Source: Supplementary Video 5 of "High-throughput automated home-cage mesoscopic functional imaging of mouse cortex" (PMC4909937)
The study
The authors built a home cage in which group-housed, water-restricted mice fix their own heads in a tube to get water while a Raspberry Pi camera images the cortex through intact bone.

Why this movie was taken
It shows cortical activity in awake head-fixed mice given water drops. It is an average of 18 head-fixations, probably all from one Ai94 GCaMP6s mouse (Emx1-cre;CaMK2-tTA;Ai94), as in the matching figure. GCaMP6 is a calcium indicator expressed mainly in neurons. Colour shows fractional fluorescence change (ΔF/F0, -2 to 4%; blue low, red high), not raw brightness. Processing generally included 0.3-3 Hz filtering and removal of the signal common to the whole window. The single panel shows both sides of the cortex from above, masked in black. The white plus probably marks bregma, but this is not stated. In the task, water comes on tube entry and then at 10-s intervals; deliveries are not marked in the frames shown. Acquisition was 30 Hz; the clock runs from 0 to about 26.3 s. Scale bar 1 mm.

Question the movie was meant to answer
Does cortical calcium signal change around water delivery, and if so where and when?

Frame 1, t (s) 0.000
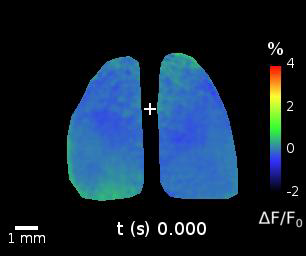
The dorsal cortex of an awake, head-fixed mouse is seen from above through intact bone, both hemispheres together, with the narrow end probably frontal and the broad end posterior. Excitatory neurons, targeted by the Emx1 and CaMK2 drivers, carry GCaMP6s. When they fire, calcium enters through voltage-gated channels and the sensor brightens, then decays over roughly a second, so each spot reports the pooled activity of many cells and their processes, weighted toward superficial layers. In mice generally, motor and somatosensory areas occupy the front and middle of this view, and retrosplenial and visual areas the back. A water drop should engage tongue and mouth sensation, licking and reward-related arousal; the experiment asks which areas respond, and when.

At this moment the cortex shows no coordinated response. The whole map lies within about -0.2 to +0.4% and centres on zero, with only faint dips of about 0.2% behind and lateral to probable bregma and a faint rise at the posterior end of one hemisphere. Because the window-wide signal was probably removed, zero here means average for the window, not silence. Such a flat first map could be a quiet moment, but a band-pass filter starting up would also pull the signal to zero. Averaging 18 fixations should mute activity not locked to the task.

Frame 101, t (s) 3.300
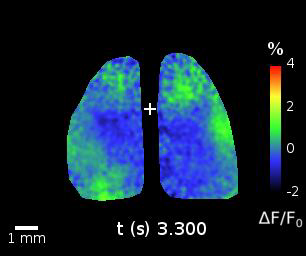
Sensorimotor cortex on both sides now swings from a trough to a clear activation. At about 0.8 s, matching patches 1 mm behind and 1.5-2 mm lateral to probable bregma, where limb somatosensory cortex lies, fall to nearly -2% while posterior cortex turns positive. Neurons in the same patches recover by 1.2-1.5 s and peak near 2.2 s at about 1.5-2%. By 2.8 s they are below zero again and signal is higher in posterolateral cortex, more strongly in one hemisphere. By 3.3 s both frontal areas, one lateral margin and the opposite posterior cortex are modestly positive.

The mirrored patches suggest a shared drive through thalamic input and callosal connections, probably from limb or body movement as the mouse settles into fixation, though licking could contribute. GCaMP6s decays slowly, so the quick reversals probably owe something to the band-pass filter. Swings this large with no marked drop are comparable to those in an unaveraged companion recording of the same window, so a single fixation, or very few, may dominate this map. Branching, vessel-like swings along both edges of the midline, negative near 1.1 s and positive near 1.8 s, look more like head motion or blood flow than firing.

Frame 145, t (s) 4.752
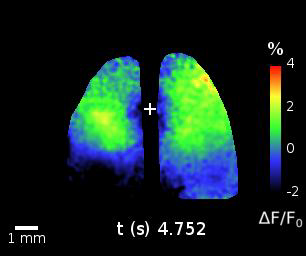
The sensorimotor cortex now activates strongly on both sides, the broadest response so far. Neurons in the limb sensorimotor patches are at their trough near 3.6 s, while posteromedial cortex, probably retrosplenial and visual, is positive. The patches recover to about zero or slightly above by 4.2 s, then rise mostly between 4.5 and 4.75 s to around 2%. In one hemisphere the activity spreads forward and sideways, reaching about 3% at the frontolateral edge, near where mouse orofacial motor cortex lies.

Limb plus possible orofacial recruitment fits movement, perhaps with licking, but no water delivery is marked, so the trigger is unknown. The same patches peaked near 2.2 s, so this may be a repeated movement or a slow rhythm shaped by the filter.

Posterior cortex drops below -2% in one hemisphere. Removing the shared signal would exaggerate this, but its one-sidedness suggests added motion or blood-volume effects, as do the branching midline signals at 3.8 and 4.5 s; it should not be read as proven inhibition.

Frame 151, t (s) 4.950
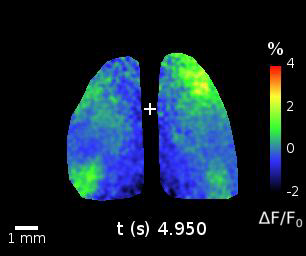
The broad sensorimotor activation ends, leaving a frontolateral focus in one hemisphere while posterolateral cortex, probably visual or neighbouring association areas, rises on both sides. Limb-area neurons fall from about 2% to near zero, mostly after 4.82 s. GCaMP6s unbinds calcium too slowly for firing to end the signal this abruptly, so filtering and subtraction of the shared signal probably sharpen the drop.

The frontal focus stays near 2%, so its drive outlasts that of the limb patches. Continued licking or other orofacial movement could explain this, though its one-sidedness is unexpected for licking and may reflect unequal coverage or edge motion.

Posterolateral cortex reaches about 1–1.5% on the side that had dipped below -2%, and less on the other, while posteromedial cortex stays negative. This resembles the sensorimotor-to-posterolateral order near 2.2–2.8 s, which could be a recurring network sequence. A swing of over 3% in 0.2 s, however, probably includes motion, blood-volume or filter rebound.

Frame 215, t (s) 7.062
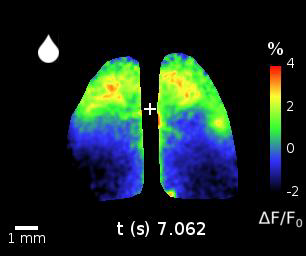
Water delivery is now marked for the first time, and frontal cortex switches on in both hemispheres around it. The drop symbol is present by 6.73 s, when lateral frontal neurons sit near -2%. Frontal signal crosses zero at about 6.9 s on both sides, and by 7.06 s it reaches 2–3%. The core lies about 1 mm in front of probable bregma and 1.5 mm lateral. Stimulation mapping elsewhere put whisker motor cortex at 1.9 mm anterior and 1.4 mm lateral, and tongue-jaw motor cortex at 1.8 and 2.6 mm (PMC6859494), so this core fits motor cortex generally and is not specifically the tongue-jaw area. A small lateral focus on one side, 0.3 mm behind and 3.2 mm lateral, is close to where tongue-jaw sensory cortex was mapped in that study. Licking with mouth sensation fits, and whisking, forelimb movement or reward arousal could contribute. The 2.2 and 4.75 s events preceded this mark, so water is a less likely cause of them.

Beforehand, posterolateral cortex stayed mildly positive while frontal signal sank. That frontal dip could reflect anticipatory quiet, but a filter that runs in both time directions would also create one, and a smoother companion movie of the same window, with the same drop timing, shows frontal cortex slightly positive at this point. Posterior cortex now falls to about -2% or lower, which subtracting the shared signal would exaggerate. The one-sided posterior flare above 4% at 6.34 s, before the symbol, is probably motion or stray light, since neighbouring cortex shows no matching response across the midline.

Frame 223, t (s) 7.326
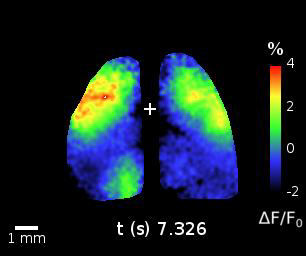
The water-associated response now moves sideways from the frontal core into lateral sensorimotor cortex. Frontal neurons peaked near 7.06 s; the frontolateral territory peaks about 0.3 s later on both sides, at roughly 3.5% in one hemisphere. In the other, the small lateral focus enlarges and joins the frontal focus, forming an oblique band at about 2–2.5%. This frontal-to-lateral order fits motor cortex starting a mouth movement and orofacial somatosensory cortex then receiving trigeminal input through the thalamus from water and spout contact, probably with forelimb areas included. Individual licks, typically 6–8 per second in mice, would be lost to the filter.

Medial frontal signal meanwhile falls from roughly 1–2% to below zero, mostly after 7.19 s. Because the midline edges collapse with it, vessel or motion signal probably contributed to the earlier medial part of the response.

Posteromedial cortex, probably retrosplenial or medial visual, climbs from about -1% to 1–1.5% in one hemisphere only. Its growth into a compact patch could reflect arousal or visual input, but the missing partner across the midline keeps a neuronal origin uncertain.

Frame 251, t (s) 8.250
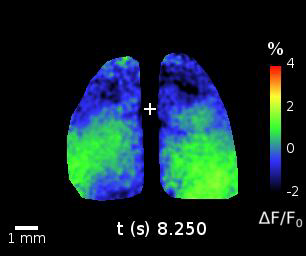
The water-associated response ends, and activity moves back through sensorimotor cortex into posterolateral cortex. Frontolateral neurons fall from about 2.5–4% to near 1–2% by 7.66 s and below zero by 8.05 s, slightly more slowly in the hemisphere with the weaker peak. From 7.66 to 7.92 s, paired patches behind and lateral to probable bregma, likely limb sensorimotor cortex, become mildly positive. Posterolateral cortex, probably visual and association areas, then reaches 1–1.5%, first in the slower-decaying hemisphere and about half that in the other by 8.25 s.

Cortico-cortical spread, or postural movement and arousal following the drop, could drive this sequence, which resembles the two earlier ones. Filter undershoot and shared-signal subtraction would deepen the frontal trough and inflate the posterior rise, so the trough does not show that licking stopped. The paired middle stage, however, is hard to explain by subtraction alone.

The one-sided posteromedial patch is gone by 7.66 s. Its brevity does not separate neural from vascular sources, because the same filter also shortens the frontal response; the missing partner in the other hemisphere remains the stronger reason for doubt.

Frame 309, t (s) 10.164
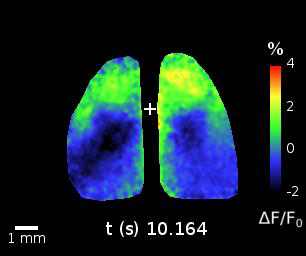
Frontal cortex reactivates on both sides about 3 s after the water-associated response, although no new drop is marked here. Posterolateral cortex holds its positive phase to 8.84 s while frontolateral neurons stay near -2%. By 9.5 s paired limb sensorimotor patches reach about 1%, and the map is nearly flat at 9.83 s. Frontal neurons then climb to roughly 1.5–2.5% by 10.16 s, with weaker signal along the lateral margins, as limb sensorimotor cortex falls toward -2%.

The core sits where the water-associated response began, about 1 mm in front of probable bregma, so another bout of licking, whisking or forelimb movement could drive it. The pattern is therefore not proof of water delivery. A 0.3–3 Hz filter alone cannot explain it: its echo at this delay should be only about a tenth of the first peak, near 0.2%. In a companion movie of the same window with the same drop timing, frontal cortex is slightly negative at this moment, which argues for a spontaneous event and against a fixed late effect of water. Shared-signal subtraction would deepen the limb-area trough.

The branching midline flare at 9.24 s, gone by 9.5 s, points to vessel or head motion. The positive midline strip at 10.16 s likewise makes the medial part of the response less certain than its frontal core.

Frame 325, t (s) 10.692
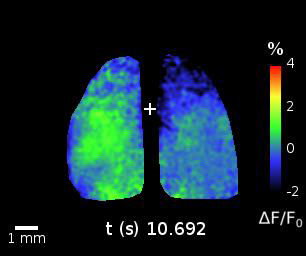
Frontal cortex shuts down again and the sensorimotor cortex behind it recovers, so this reactivation is briefer than the water-associated response. In the stronger hemisphere, frontal signal falls from about 2% at 10.30 s to near -0.5% by 10.56 s and about -2% now. The opposite frontal area fades more gently, to about zero. Limb sensorimotor cortex climbs steadily from its trough to roughly 1% on that gentler side but only to around zero on the other.

The front-to-back order seen after water recurs, but without growth of a lateral orofacial focus. That weakens the case for a renewed licking bout, while a brief movement or a spontaneous swing between motor and somatosensory cortex remains plausible. The fast frontal loss outpaces GCaMP6s decay, so it cannot be read as silencing.

A branching signal near the midline flares at 10.43 s and is negative at the same place by 10.69 s, pointing to vessel or head motion. The short flare above 3% at the frontolateral edge may share that cause.

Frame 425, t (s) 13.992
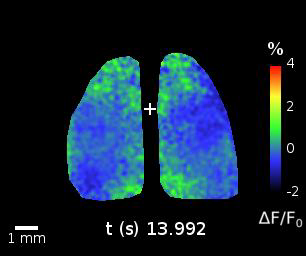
Sensorimotor cortex runs through another cycle with no marked drop, moving from limb areas to probable whisker areas. Limb sensorimotor neurons peak as matched patches at about 1.5–2% at 11.75 s while medial frontal cortex falls, averaging about -1% with its core near -2%. By 12.34 s signal is higher in lateral and posterolateral cortex. At 12.94 s paired frontal foci reach about 1.5–2%, with both lateral margins active and medial limb cortex at its trough.

The lateral foci lie about 1 mm behind and 3.2–3.6 mm lateral to probable bregma, and the frontal foci 0.9 mm in front and 1.6 mm lateral. Whisker sensory cortex has been mapped at 1.4 mm behind and 3.4 mm lateral, with a whisker motor partner 1.5–1.9 mm in front and 1.3–1.4 mm lateral, whereas tongue-jaw areas lie further forward and lateral (PMC6859494). Whisker sensory and motor cortex working together, probably during whisking, therefore fits better than licking. This differs from the response to the drop, whose lateral focus lay further forward.

The frontal foci are gone by 13.46 s as posteromedial signal rises, strongest along the midline, where vessel or motion effects are likely. The cortex is now nearly flat, with weak frontal and posteromedial signal and mildly negative lateral sensorimotor cortex.

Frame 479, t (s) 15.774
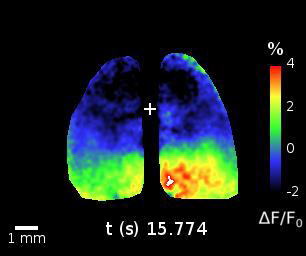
Posterior cortex, probably visual and retrosplenial, becomes strongly positive in both hemispheres while frontal cortex falls to about -2% or below. Before this, paired limb sensorimotor patches reach about 1% at 14.59 s, then activity moves to lateral and posterolateral cortex, near 2% in one hemisphere and weaker in the other by 15.18 s.

At 15.44 s frontal and sensorimotor cortex are broadly positive and posterior cortex is near -2%. By 15.77 s the pattern has inverted, with posterior signal at 1–2.5% on one side and up to about 4% on the other, strongest near the midline where retrosplenial cortex lies. The positive zone starts about 1.3–1.9 mm behind probable bregma and closely matches (r = 0.93) the territory that fluctuates with a retrosplenial site in a companion correlation movie, so its straight border follows a known cortical network.

With 10-s spacing, the next drop is due near 16.7 s, so anticipatory arousal is possible, as is a spontaneous retrosplenial-visual event. A swing of 4–6% in 0.33 s still suggests that motion, blood volume or shared-signal subtraction adds to any neural response. The midline flare at 14.26 s, branching like vessels and quickly gone, also points to motion.

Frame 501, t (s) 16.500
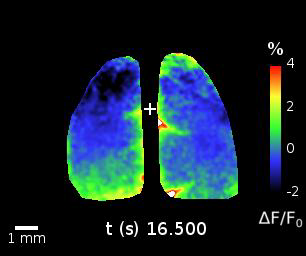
Posterior cortex loses its strong positive signal while activity extends forward into limb sensorimotor cortex, with frontal cortex still suppressed. In the stronger hemisphere, posterior signal stays at 3–4% or above until about 15.9 s, then falls to roughly 1% by 16.37 s. Sensorimotor cortex meanwhile climbs from about -1.5% to near zero or slightly above there, and more weakly on the other side. This back-to-front order reverses the earlier limb-to-posterolateral sequence. Postural movement or arousal before the expected drop could drive it, but a fading shared or blood-volume signal could look similar.

Between 16.37 and 16.50 s the medial margins flip from near -2% to 2% or more, with short branches leaving the midline near probable bregma. These branches lie on the surface veins seen in raw images of the same window. Both edges of the midline brighten together and the veins brighten as whole lines, so a change in blood volume or a vertical brain movement fits better than a sideways or front-back shift, and better than firing. One frontal area recovers toward zero in that same step, so its rise is not secure evidence of neural activation. No drop is marked yet, so none of this can be assigned to water.

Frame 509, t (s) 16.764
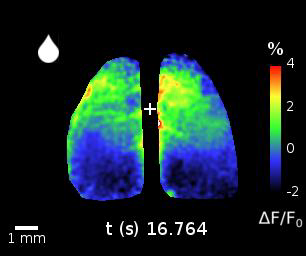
Frontal and sensorimotor cortex switch on around a second marked water drop, about 10 s after the first, while posterior cortex falls toward -2%. This repeats the early 7.06 s layout, which strengthens the case that the response is locked to water. The mark is present by 16.63 s, when medial frontal and limb sensorimotor neurons in one hemisphere have reached about 1–2%. The other hemisphere, whose frontal cortex was deepest in its trough, catches up by 16.76 s, with a frontolateral focus near 2–3%.

Valve sound, spout contact and the start of licking could all recruit these areas. However, a filter running both ways in time can advance onset, so this speed is not a true neural latency. Activity is broader and more medial than after the first drop, and the earlier-rising hemisphere's frontolateral margin stays below zero, so paired orofacial recruitment is not yet clear. Persistent midline signal and fine curved stripes suggest some motion, and shared-signal subtraction probably deepens the posterior fall.

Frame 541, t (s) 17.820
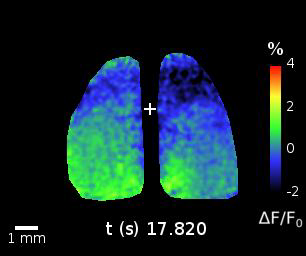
The second drop produces the strongest frontal response so far, in both hemispheres. Frontal neurons climb past 4% by 17.16 s, about 0.5 s after the mark first appears, close to the timing of the first response's peak. The frontolateral margin that lagged earlier turns positive by 16.90 s, making paired recruitment clearer, and the small lateral focus seen after the first drop reappears in the same hemisphere, at about 1–1.5%. The midline and branching signals weaken as these foci grow, so motion is unlikely to explain the core. The core lies about 1.2 mm in front of probable bregma and 1.4 mm lateral, slightly more medial than after the first drop and nearer to mapped whisker than tongue-jaw motor cortex (PMC6859494). Licking probably drives part of it, with whisking, forelimb movement and reward-related input likely joining in.

The frontal signal falls to about 2% by 17.42 s and below zero by 17.82 s, again slightly more slowly in the weaker hemisphere. This outpaces GCaMP6s decay, so filter undershoot probably contributes. Posterior cortex rebounds from below -2% to about 1%, broadly on one side and mainly posteromedially on the other, without the distinct paired limb stage seen before. Shared-signal subtraction could account for much of that rebound.

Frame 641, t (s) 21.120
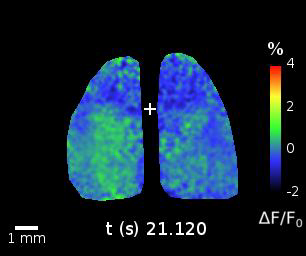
Frontal cortex swings through a deep trough and then reactivates on both sides without a newly marked drop. At 18.35 s both frontal areas are near or below -2% at their cores while posterior cortex reaches 1–1.5%. By 19.47 s frontal neurons reach about 1% in one hemisphere and 3% in the other, spreading into frontolateral cortex as posterior signal falls below zero. Continued licking, spout checking or another movement could drive this. A late frontal rise also followed the first drop, but about 3.4 s after that mark and 2.8 s after this one. In a companion movie of the same window and drop timing, frontal cortex is negative at the earlier moment and only weakly positive on one side now, though limb and frontolateral cortex is mildly positive. A consistent late response to water is therefore not shown. Filter echo should be only about a tenth of the drop response, too small to explain this rise, although undershoot probably adds to the trough.

The frontolateral focus is gone by 20.06 s. Branching signal beside probable bregma, still there at 20.59 s, follows midline margins that were strongly negative at 18.35 s, so venous blood volume or head motion is likelier than firing. By 21.12 s only weak limb sensorimotor and posterior signal remains, mainly in one hemisphere.

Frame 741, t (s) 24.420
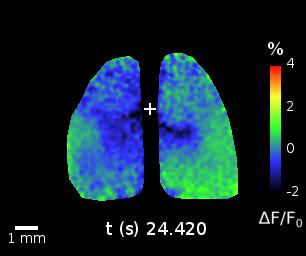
The cortex returns to drop-independent cycling, with probable whisker and limb sensorimotor areas alternating on both sides. By 21.65 s lateral and posterolateral cortex rises to about 1–1.5%. Lateral signal persists at 22.18 s, reaching about 2% at one margin, joined by weak frontal foci as limb sensorimotor cortex sinks toward -2%. Compact paired foci close to the midline at 21.78 s, with lateral margins 2–3.5 mm from the midline and behind probable bregma, suggest whisker sensory cortex and medial motor cortex active together, as in whisking. Limb neurons then form matched, compact patches that peak near 2% at 23.2 s, are still 1–1.5% at 23.36 s, and fall to between -1 and -2% in the same places by 23.89 s. Posterolateral signal is now stronger in one hemisphere, but it follows the limb peak by over half a second and only on that side.

The paired patches lack vessel-like branches, so shared thalamic and callosal drive, perhaps with limb movement, is likelier than motion. With no new drop marked, these patterns are not specific to water. The half-second reversal outpaces GCaMP6s decay, so the band-pass filter probably shapes the trough.

The broad sensorimotor rise at 22.77 s is less secure: bright midline branches, negative again at 24.42 s, and ragged borders suggest venous blood-volume change or head motion.

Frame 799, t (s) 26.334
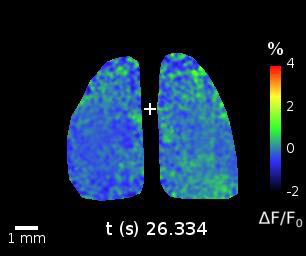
Cortical activity becomes one-sided and weak, then drops to near zero only in the last instant, before any third drop is marked. Sensorimotor neurons in one hemisphere rise to about 1.3% along an oblique band at 24.75 s, and by 25.08 s activity extends to the midline at roughly 1.6%. The other hemisphere shows only a small medial patch, with its lateral cortex averaging about -0.5%. A unilateral limb movement could produce this, but the midline margins stay positive at 25.34 s and turn negative by 25.74 s, so motion or venous blood volume probably contributes. Lateral and posterolateral cortex is then weakly positive on both sides, and a one-sided posterior focus at 26.00 s fades within 0.33 s. Frontal cortex still rises modestly on both sides near 26.1 s, to local values of 1–1.6%.

The final flatness arrives within about 0.1 s and resembles the first map, so it is probably a filter edge effect, not quiet cortex. With the next drop due near 26.5 s, the strong posterior rise at 15.77 s has no clear counterpart, weakening its anticipatory reading. Bilateral frontal activation, probably with lateral orofacial cortex, remains the response best tied to both marked drops.

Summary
Excitatory cortical neurons carry GCaMP6s, so calcium entry during firing brightens each area. The dorsal cortex cycled between frontal, limb sensorimotor, lateral whisker-area and posterior activity throughout. Before any marked drop, matched limb sensorimotor patches dipped to nearly -2% at 0.8 s and rose near 2.2 and 4.75 s. After the first mark (present by 6.73 s), frontal cortex on both sides rose to 2–3% by 7.06 s. Frontolateral and lateral, probably orofacial, cortex peaked about 0.3 s later, and the frontal response ended by 8.05 s. After the second mark (by 16.63 s), frontal cortex exceeded 4% at 17.16 s and was below zero by 17.82 s. The frontal core lies about 1 mm in front of probable bregma and 1.5 mm lateral, nearer to mapped whisker than tongue-jaw motor cortex (PMC6859494). Licking probably contributes, with whisking, forelimb movement and reward arousal possible. Weaker frontal activations without a marked drop came at 10.16, 12.94 and 19.47 s; they are too large to be filter echo. Filtering and shared-signal subtraction probably shaped the fast reversals and posterior troughs, and the near-flat first and last maps are probably filter edge effects.

The movie is described as an average of 18 fixations, but its activity away from the drops (0.52% standard deviation) matches an unaveraged recording of the same window (0.58%). The companion movie labelled as a single trial shows only 0.15% after the same filtering, about what averaging 18 would leave (0.14%). The two may have been exchanged, so this movie may show a single fixation.

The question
Partly. Calcium signal changes around both marked drops. Frontal cortex rises on both sides within about half a second of the first frames showing the mark, while posterior signal falls toward -2%; 7.06–7.33 s and 16.76–17.16 s show this best. A lateral, probably orofacial, focus joins on one side after both drops, at about 2.2% and then 1.2%. The companion movie with the same drop timing supports time-locking: frontal cortex there rises to about 2% after both drops, with the same lateral focus, and shows no clear bilateral frontal rise at 10.16, 12.94 or 19.47 s. Licking was not displayed, so water, licking and reward cannot be separated. Filtering prevents a true latency, and the posterior fall does not prove inhibition. Midline signal follows surface veins and is suspect.

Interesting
1. Limb sensorimotor activity is sometimes followed by posterolateral activity (2.2–2.8, 4.75–5.1, 7.7–8.25, 14.4–15.2 s). About half of the limb peaks show this and others do not (9.4, 19.9, 23.2 s), and the lagged correlation is no stronger than chance shifts often give. Confidence is low for both pattern and cause. Video of the limbs and face, many unfiltered trials, and a calcium-independent reflectance control would test it.

2. Parts of frontal cortex sit near -2% before both drops, and posterior cortex rises strongly at 15.77 s in a retrosplenial-visual pattern. This could be anticipation of a timed reward, but a two-way filter can create the dip, the companion movie shows neither the dips nor the posterior rise, and no comparable posterior rise precedes the expected third drop. A spontaneous retrosplenial-visual event is likelier. Confidence is low. Random delivery times, omitted drops and a one-way filter would separate these.

3. Here the second drop gives a stronger, slightly more medial frontal response than the first, but in the companion movie the two are about equal. Trial-to-trial variation is therefore likelier than growing engagement. Confidence is low to moderate. Lick sensing, per-trial statistics across mice and shuffled drop order would help.

